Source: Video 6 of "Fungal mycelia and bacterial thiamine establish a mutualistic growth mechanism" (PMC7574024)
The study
The authors co-culture the filamentous fungus Aspergillus nidulans with the bacterium Bacillus subtilis, film them live, and use mutants, gene expression and metabolite measurements to ask how the two affect each other.

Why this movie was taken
It is the wild-type co-culture in a set of time-lapses; companion movies show the bacterium alone and a flagella-deficient (Δhag) bacterium with the fungus. The bacterium is B. subtilis strain 168, which does not make surfactin, a surfactant needed for swarming on solid agar. Green is the bacteria, which carry a fluorescent protein (ZsGreen in the paper's green strains); it marks cells and does not report an activity. Grey is transmitted light (DIC), showing the unlabelled fungus. Single merged panel. One frame every 10 min; the caption says 15 h in total, but the printed clock runs from 0 to about 16:04, read here as hours and minutes. Scale bar 100 µm. The medium is not stated for this movie; related experiments used minimal agar.

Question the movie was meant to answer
Where are the bacteria over time, relative to the fungus, as the two grow together?

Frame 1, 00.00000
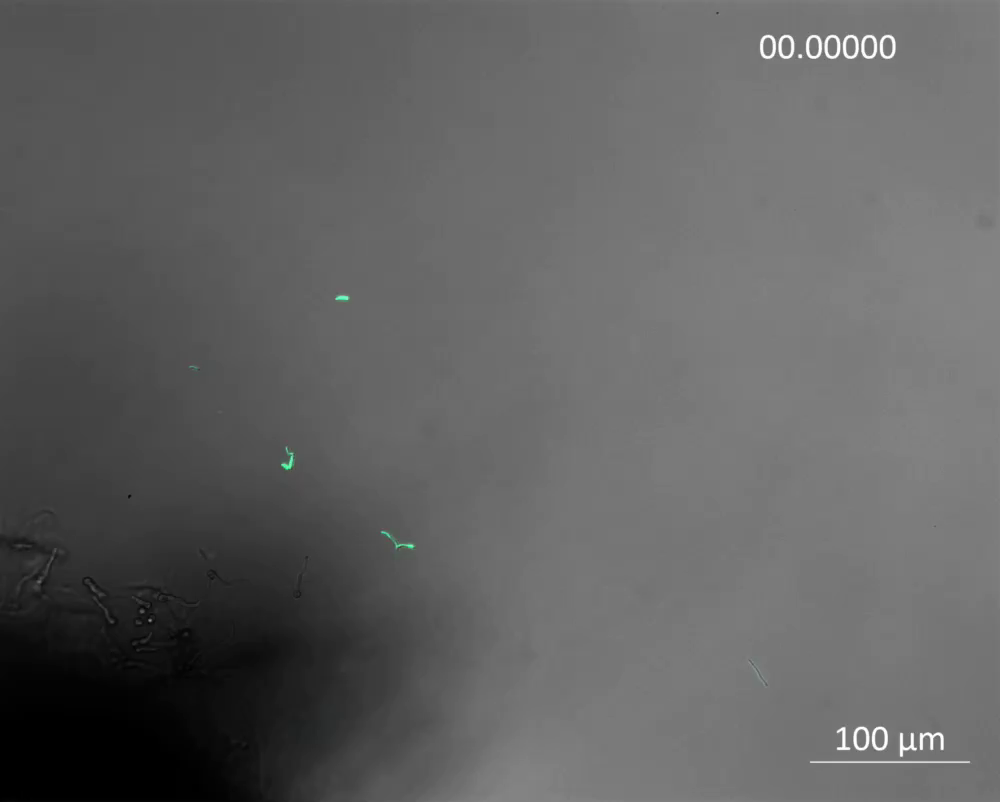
The movie pairs two organisms that spread in very different ways. Aspergillus nidulans extends at its hyphal tips, where secretory vesicles deliver membrane and wall-building enzymes, so hyphae can cross bare agar and branch into a network. Bacillus subtilis multiplies by elongating and dividing, and often stays in chains when daughter cells do not separate. Its flagella drive swimming in liquid, but strain 168 lacks the surfactin needed to swarm over solid agar, so by itself it should spread mainly by growth. The experiment asks where the bacteria go once hyphae grow among them, and the Δhag companion tests whether flagella matter.

At time zero the fungus is young: conidia, still round or swollen, sit among germlings with short, mostly unbranched germ tubes roughly 20–30 µm long, gathered at the edge of a dark area that is probably the dense inoculum or the edge of a drop. The bacteria are sparse, a handful of ZsGreen-marked rods and short bent chains about 10–20 µm long, too long to be single typical cells. Two are only dimly labelled, perhaps out of focus or low in ZsGreen. The nearest bright chain lies about 50 µm from a germling, and no bacterium visibly touches the fungus, although the dark area could hide contacts.

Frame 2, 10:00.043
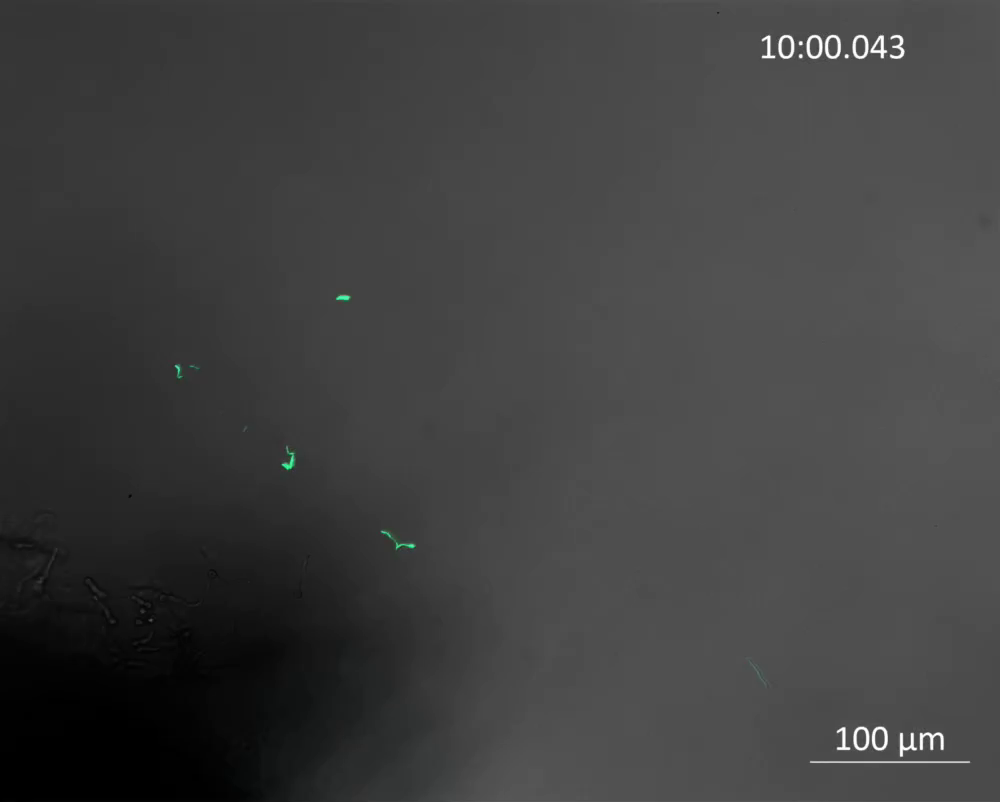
Little has happened biologically, and the clock's form suggests why: 10:00.043 here almost certainly means 10 minutes, one acquisition interval, not 10 hours. The germlings keep the same shapes and lengths, whereas *A. nidulans* left for 10 hours would normally build long, branched hyphae. In 10 minutes a young germ tube probably adds only a few micrometres at most, which could go unnoticed here, with the transmitted light also dimmer.

The bright *B. subtilis* chains stay put, so they are probably held on the surface, and none has clearly lengthened. The exception is a short bent ZsGreen-marked chain, roughly 8 µm long, newly visible beside a dim one. Division could hardly produce it this fast, so it probably drifted, swam or settled into focus. A faint rod is also now about 20 µm from where another faint one lay, though these may be different cells. Flagellar swimming through a thin liquid film is possible but unproven. No bacterium visibly touches the fungus yet.

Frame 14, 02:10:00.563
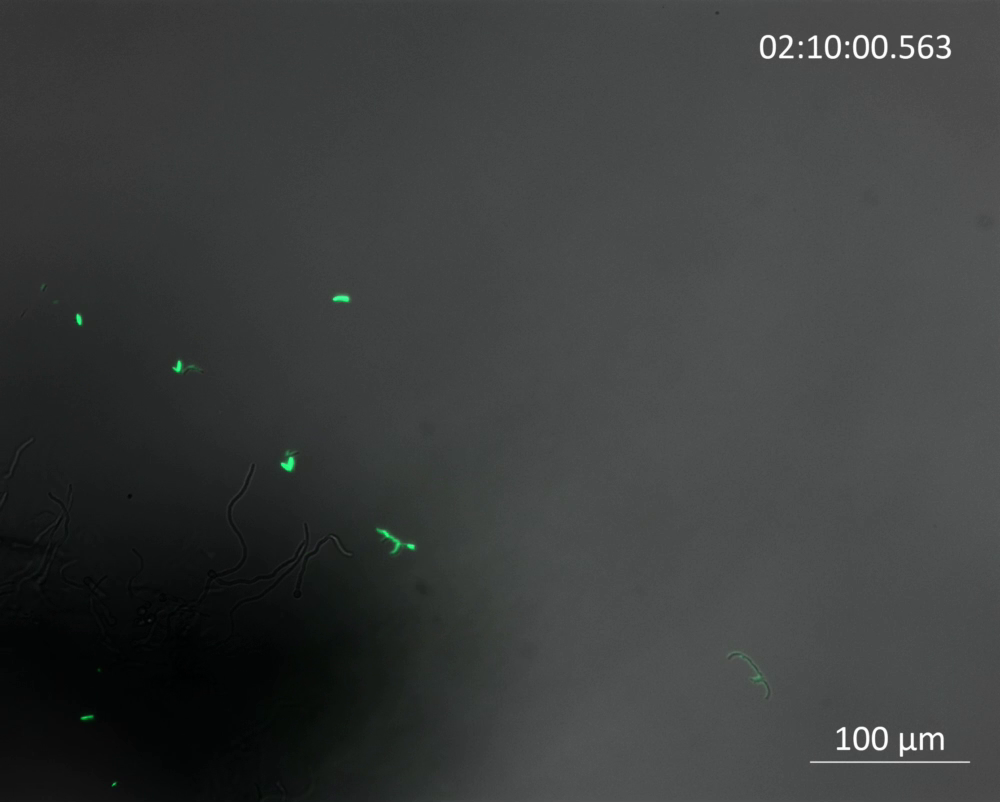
The fungus is now the fast-growing partner. Germlings send hyphae out of the inoculum edge onto open agar, and one climbs to roughly 75 µm, its tip advancing about 1 µm per minute over the last hour. This polarised tip growth confirms that the clock counted minutes earlier. Leading tips end about 20 µm from two settled bacterial clusters, but their curving paths do not show attraction.

*B. subtilis* behaves in two ways. The settled chains hold their places; some thicken, and the far, dim chain lengthens from about 20 to about 30 µm, consistent with growth without separation. Meanwhile solitary ZsGreen-marked rods appear and vanish between time points. One lay against a germ tube at 1:10 and was gone by 1:30, so that apparent contact was brief or only an overlap. These cells probably swim in a thin liquid film, which strengthens the earlier suspicion, although flow or focus could contribute. No stable gathering along hyphae is visible yet.

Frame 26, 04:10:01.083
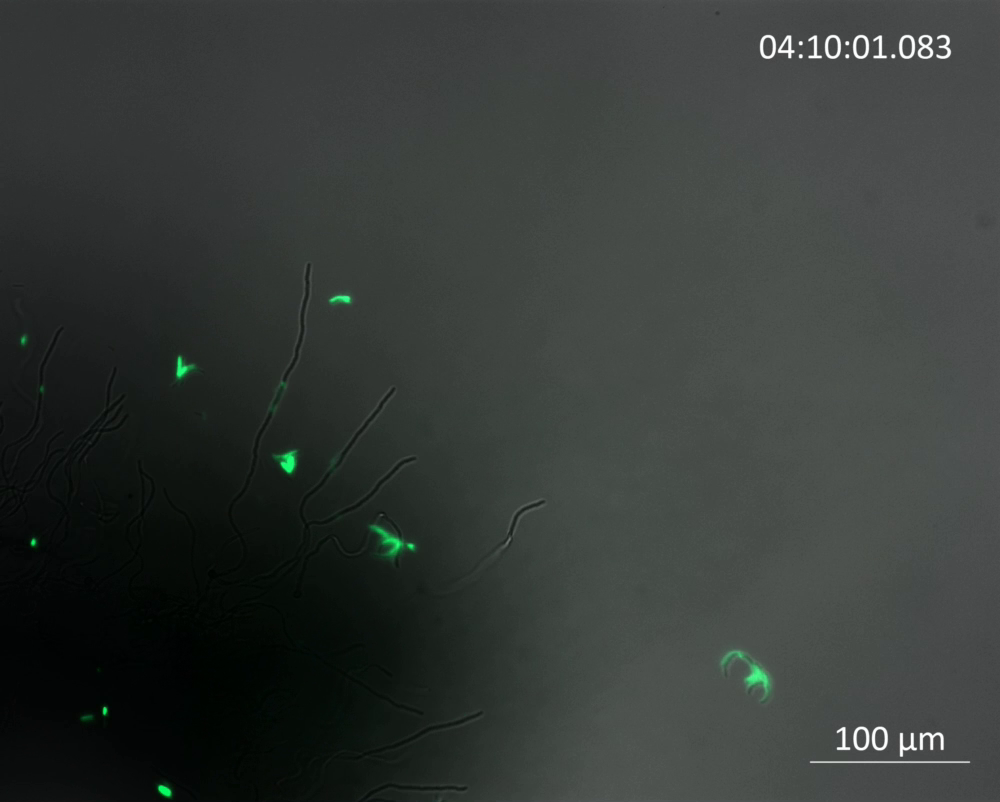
Hyphae now give *B. subtilis* a lasting foothold. A ZsGreen-marked cell appears near the tip of the longest hypha at about 2:50, and signal persists there as the tip grows past. By 4:10 it lines roughly 20 µm of both flanks, about 75 µm behind the tip. These bacteria have probably attached and are multiplying, perhaps joined by new arrivals. A second hypha holds a fainter patch from 3:50, so stable association is beginning. Other rods touch hyphae only briefly; one seen at 2:30 is gone by 2:50. Swimming in a liquid film held along the fungal wall could explain this traffic, though flagellar use is not shown.

The fungus keeps extending at about 1 µm per minute, so its tips outrun the attached bacteria. A curling hypha has also grown into a settled cluster, a contact made by fungal growth. The distant chain brightens and adds curved strands without touching fungus, so bacterial growth does not require contact.

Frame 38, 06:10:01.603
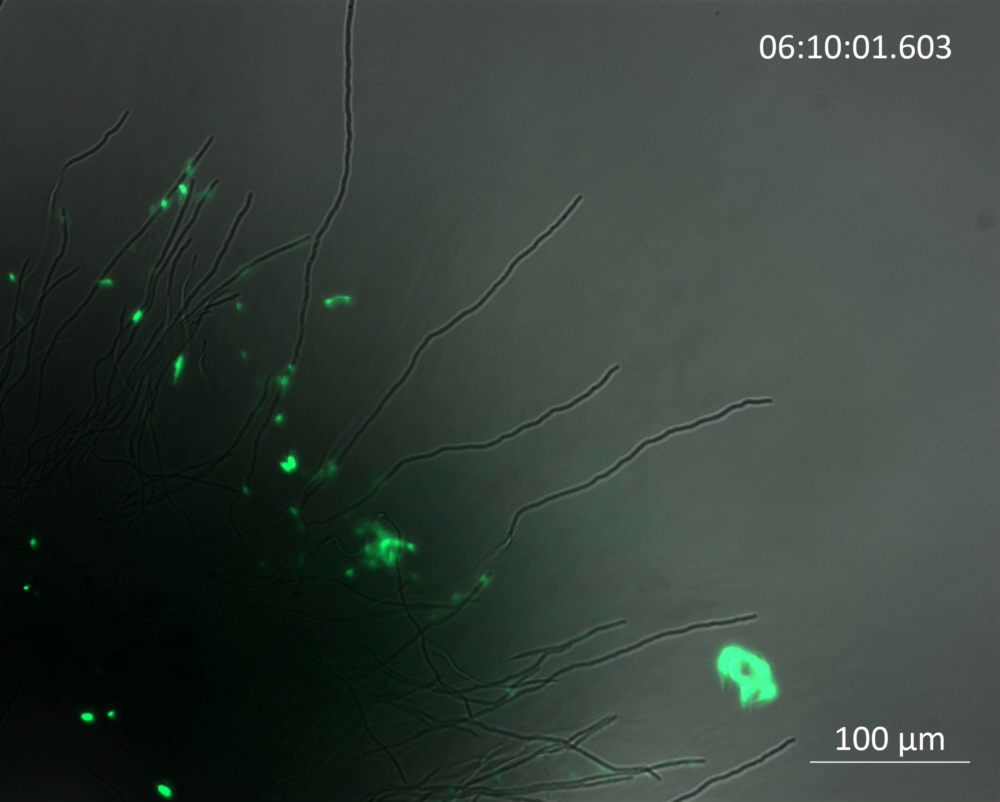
The hyphae are becoming routes by which *B. subtilis* spreads. From about 4:40, ZsGreen-marked cells appear along the hyphae nearest the inoculum, one of them within about 5 µm of an advancing tip until 5:00, and by 6:10 some sit about 25 µm behind tips. Tips therefore do not outrun every bacterium, although attached patches on the longest hypha do lag. The positions change too quickly for division alone; swimming in a liquid film along the walls is probable.

Clusters also begin to release cells. One about 15 µm from the longest hypha, with no visible contact, sheds small pieces on that side at 5:00–5:10 but keeps its core, so any liquid probably reaches beyond the wall itself. The hypha-touched cluster stays compact until 5:50, then loosens by 6:10, as signal appears on neighbouring hyphae. Its cells are probably leaving, possibly as chains separate into motile cells, but individual paths cannot be followed. The distant colony, still untouched, nearly doubles in area between 4:10 and 6:10 without shedding visible cells onto bare agar. A small chain beside the longest hypha barely grows, so lack of contact does not guarantee growth.

Leading hyphae now extend about 1.2–1.5 µm per minute, and one ends about 20 µm from that colony.

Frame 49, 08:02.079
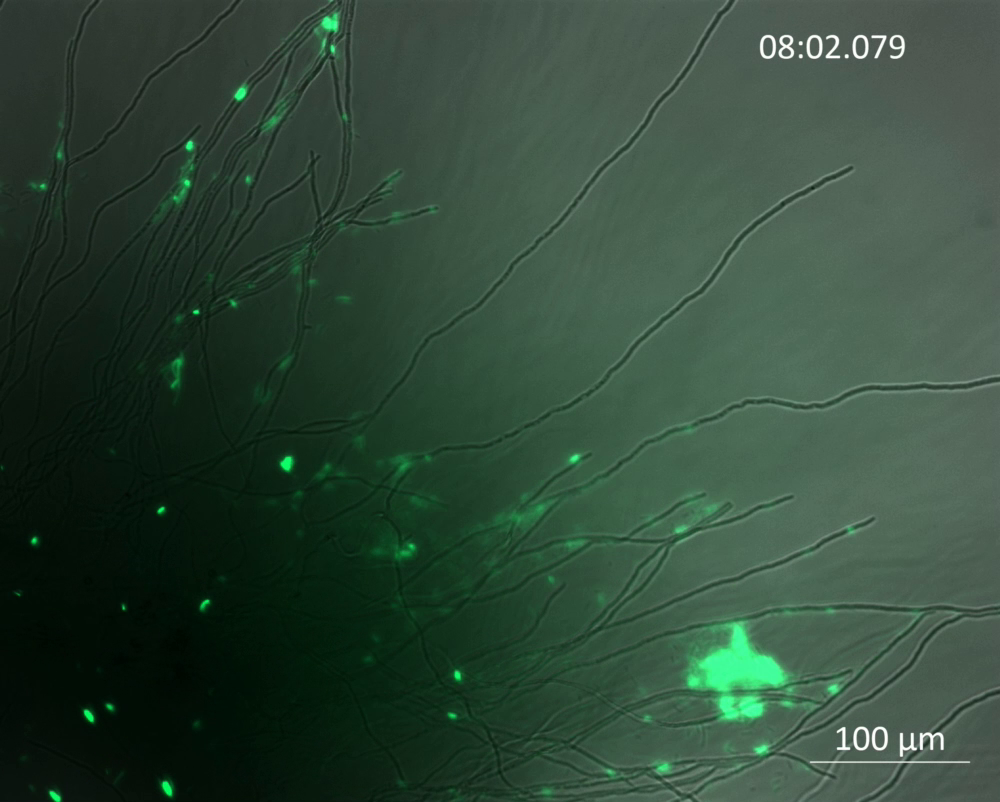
Arriving hyphae change how *B. subtilis* colonies spread. The distant colony stays compact until about 6:50, then bulges toward a hypha passing about 10–20 µm away. From 7:10–7:20 other hyphae grow into and across it, and by 8:00 (the clock omits its zero minutes) its edge has loosened and ZsGreen-marked cells dot neighbouring hyphae. Some probably came from the colony, though others could have arrived from the inoculum. The earlier touched cluster has largely dispersed, and the small chain beside the longest hypha shrinks to a faint remnant between 7:30 and 8:00 while loose cells appear between it and the hypha about 15 µm away. Release therefore does not need visible contact. A plausible cause is a liquid film around hyphae that frees cells bare agar confines; in *Serratia*, colony-edge cells switch to swimming when the liquid layer on *Mucor* hyphae reaches them (PMC5780524). Growth pressure could also produce the bulge.

Between 6:50 and 7:20 a bright group stays within roughly 10–30 µm of an advancing branch tip, moving nearly 2 µm per minute, so cells can keep pace with growth. Still, leading hyphae, at about 1.7 µm per minute, remain mostly bare in front. Several bright groups within the inoculum do not move, so nearby fungus does not mobilise every cell.

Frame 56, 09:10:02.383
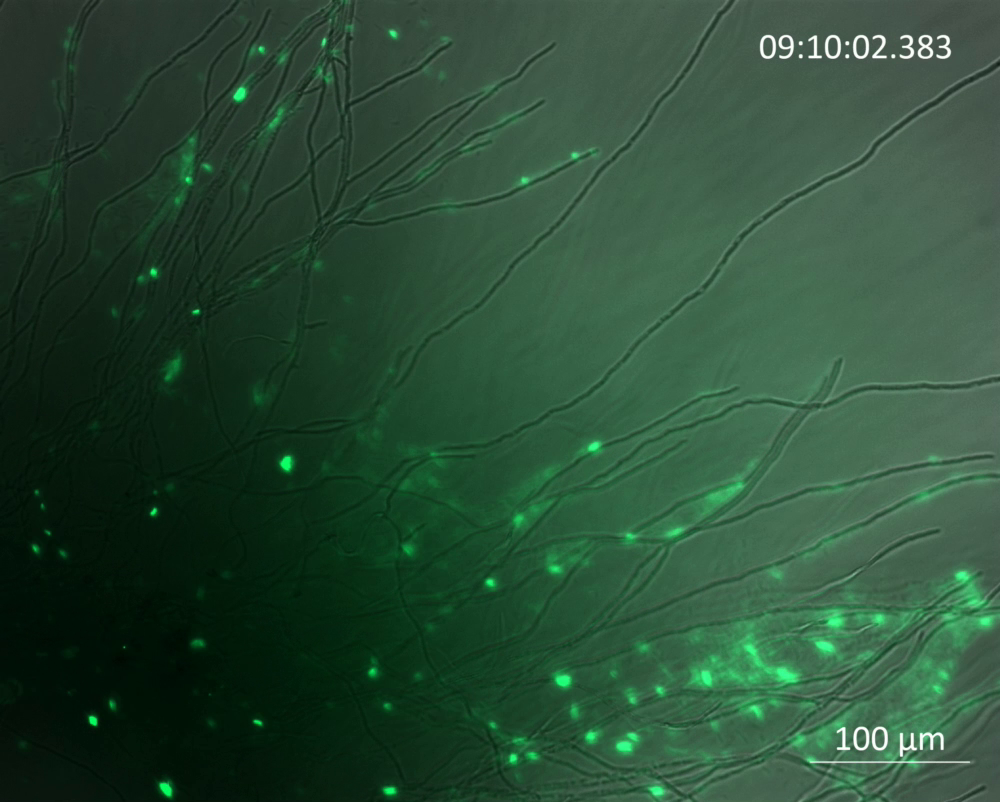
The once-compact distant *B. subtilis* colony breaks up and its cells spread through the space between hyphae. It is still dense at 8:20 and fragmenting by 8:40. By 8:50 clumps and hazier signal, probably loose or moving cells, have gone from a mass about 60 µm wide to a zone over 200 µm long. That is too fast for growth pressure, the earlier alternative. Cells are probably separating and swimming, though flow of liquid could also carry them.

The shape of the spread refines the liquid-film idea. Until 8:50 most cells fill a lens-shaped gap bounded by converging hyphae, leaving the agar outside almost empty, so the fungus probably holds liquid as a sheet between filaments. By 9:00 signal has passed the lower hyphae into the next gap. Likewise, cells fill the wedge between two neighbouring hyphae but stop about 100 µm behind their tips, which advance roughly 1.7 µm per minute.

On another branch, ZsGreen-marked cells stay within about 10 µm of the tip at every time point from 8:00 to 9:10 while it grows about 1.5 µm per minute. Wall laid down behind the apex does not move forward, so cells fixed to it would fall behind; these must move up, or be replaced, as the tip advances. A few bright groups near the inoculum remain fixed.

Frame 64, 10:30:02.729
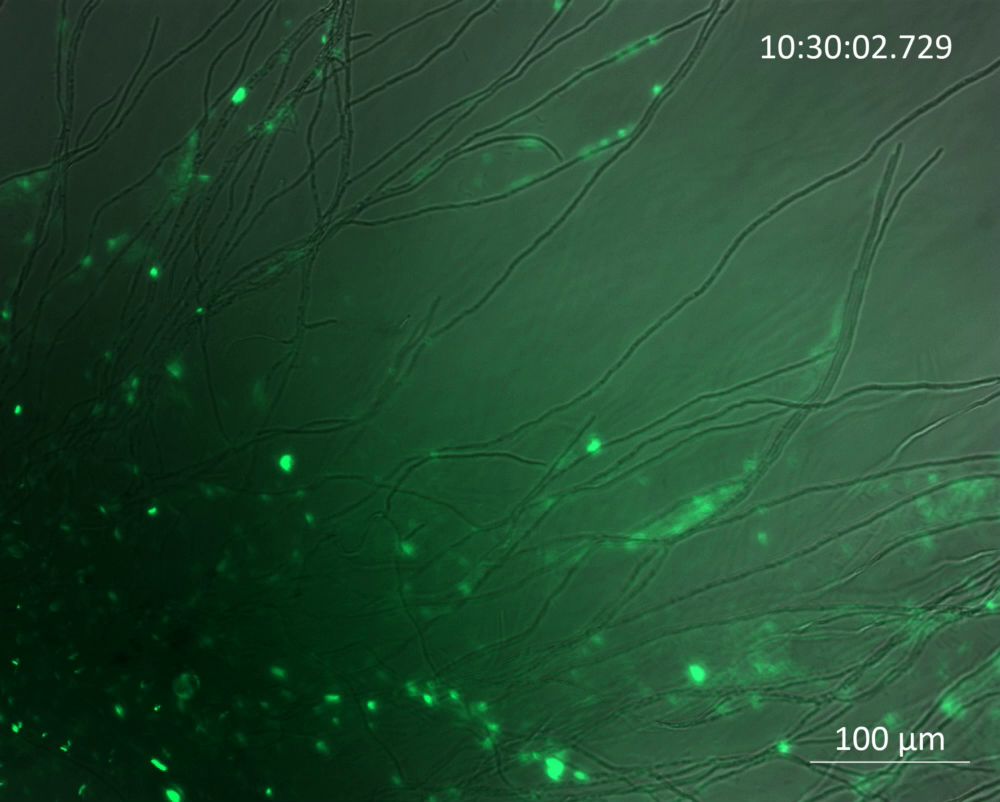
The break-up of the *B. subtilis* colony now becomes redistribution. The lens-shaped gap empties from many clumps to one bright group and faint haze, losing roughly four-fifths of its bright area. The nearby wedge stays bright, arguing against bleaching. Meanwhile clumps gather from about 9:20 along hyphae toward the inoculum, forming a string by 9:40, and the inoculum's interior gains many small rods from about 9:20. Some cells probably travelled back along the hyphae, so spread need not follow tip growth, although growth within the inoculum could contribute.

Hyphal geometry still sets where cells collect. When a hypha meets the paired leading filaments around 9:50, ZsGreen-marked cells soon occupy the new corner, about 100 µm behind the tips. Cells also fill a gap between more distant hyphae by 10:20, and open agar stays nearly empty. Liquid held where hyphae converge is the likely explanation. The lead hypha extends about 1.9 µm per minute, while the original wedge's front barely advances. Three bright groups remain fixed, probably attached.

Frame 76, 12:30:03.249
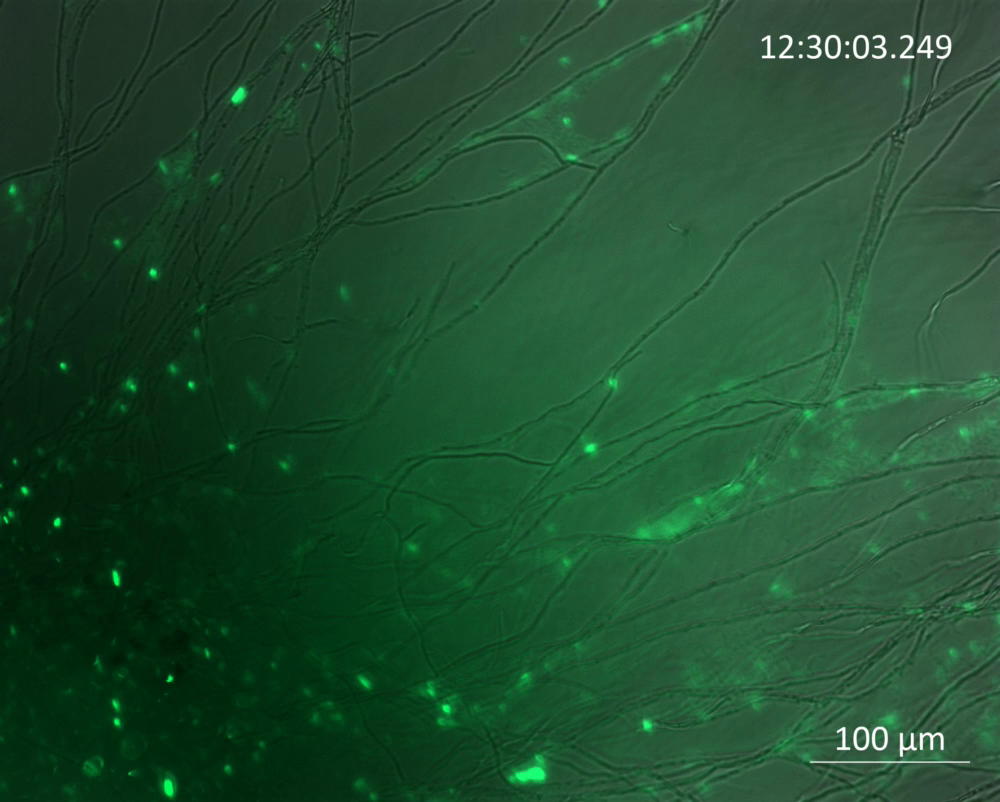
The *B. subtilis* population is still being reshuffled over a network that now changes more by joining than by reaching new ground. One of the three groups I called fixed and probably attached stays put through 11:30, then splits by 11:40, and by 12:00 only a dim remnant is left. Anchoring can therefore be temporary, probably as chains separate. Inside the inoculum, bright clumps up to about 20 µm long come and go between time points, too fast for growth.

The arching hypha reaches its neighbour by about 10:50, and ZsGreen-marked cells then occupy the enclosed gap beyond it. Others line over 100 µm of a hypha crossing the lead pair and fill the space beneath, while the original wedge stays occupied. Open agar remains nearly empty, which supports shared liquid films. Cells also appear farther along the lead pair, whose tips leave the field.

One interior branch extends only about 0.5 µm per minute, perhaps from local nutrient depletion; slowing by bacteria is unproven. A cell sits where that branch crosses a long hypha.

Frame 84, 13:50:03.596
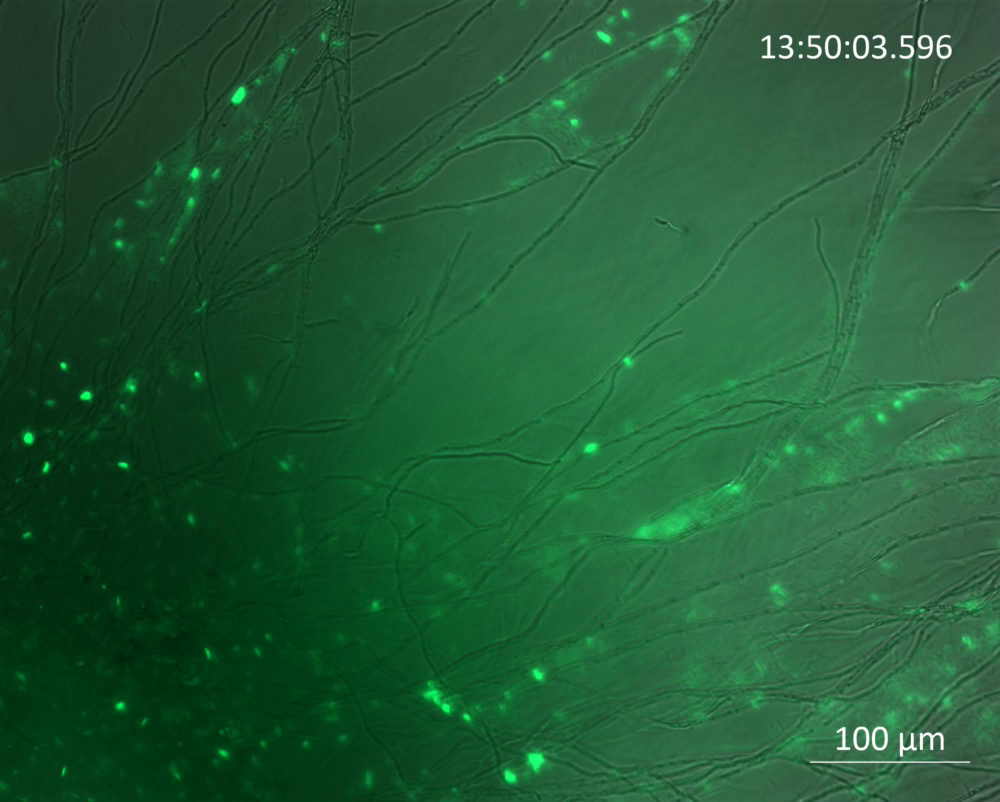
The *B. subtilis* population now turns over within spaces the fungus has already built, rather than gaining ground. A bright clump appears in the gap enclosed by the arching hypha by 13:00, and similar clumps lie about 50 µm and then 65 µm nearer the inoculum by 13:10 and 13:20. If they are one clump, it travelled back along the hyphae at about 5 µm per minute, too fast for division; swimming or flow could carry it. A string of cells lasting from about 13:10 lines a space between bundled hyphae, and the lower gaps gain haze, while open agar stays nearly empty.

Attachment remains mixed: two bright groups hold still, but a large one near the inoculum fragments. The cell at the hyphal crossing shifts about 15 µm toward the branch tip by 13:00, then stays.

Visible branches extend only about 0.25–0.35 µm per minute. Bare ones are as slow, so direct bacterial contact is an unlikely cause; nutrient depletion or diffusing metabolites remain possible.

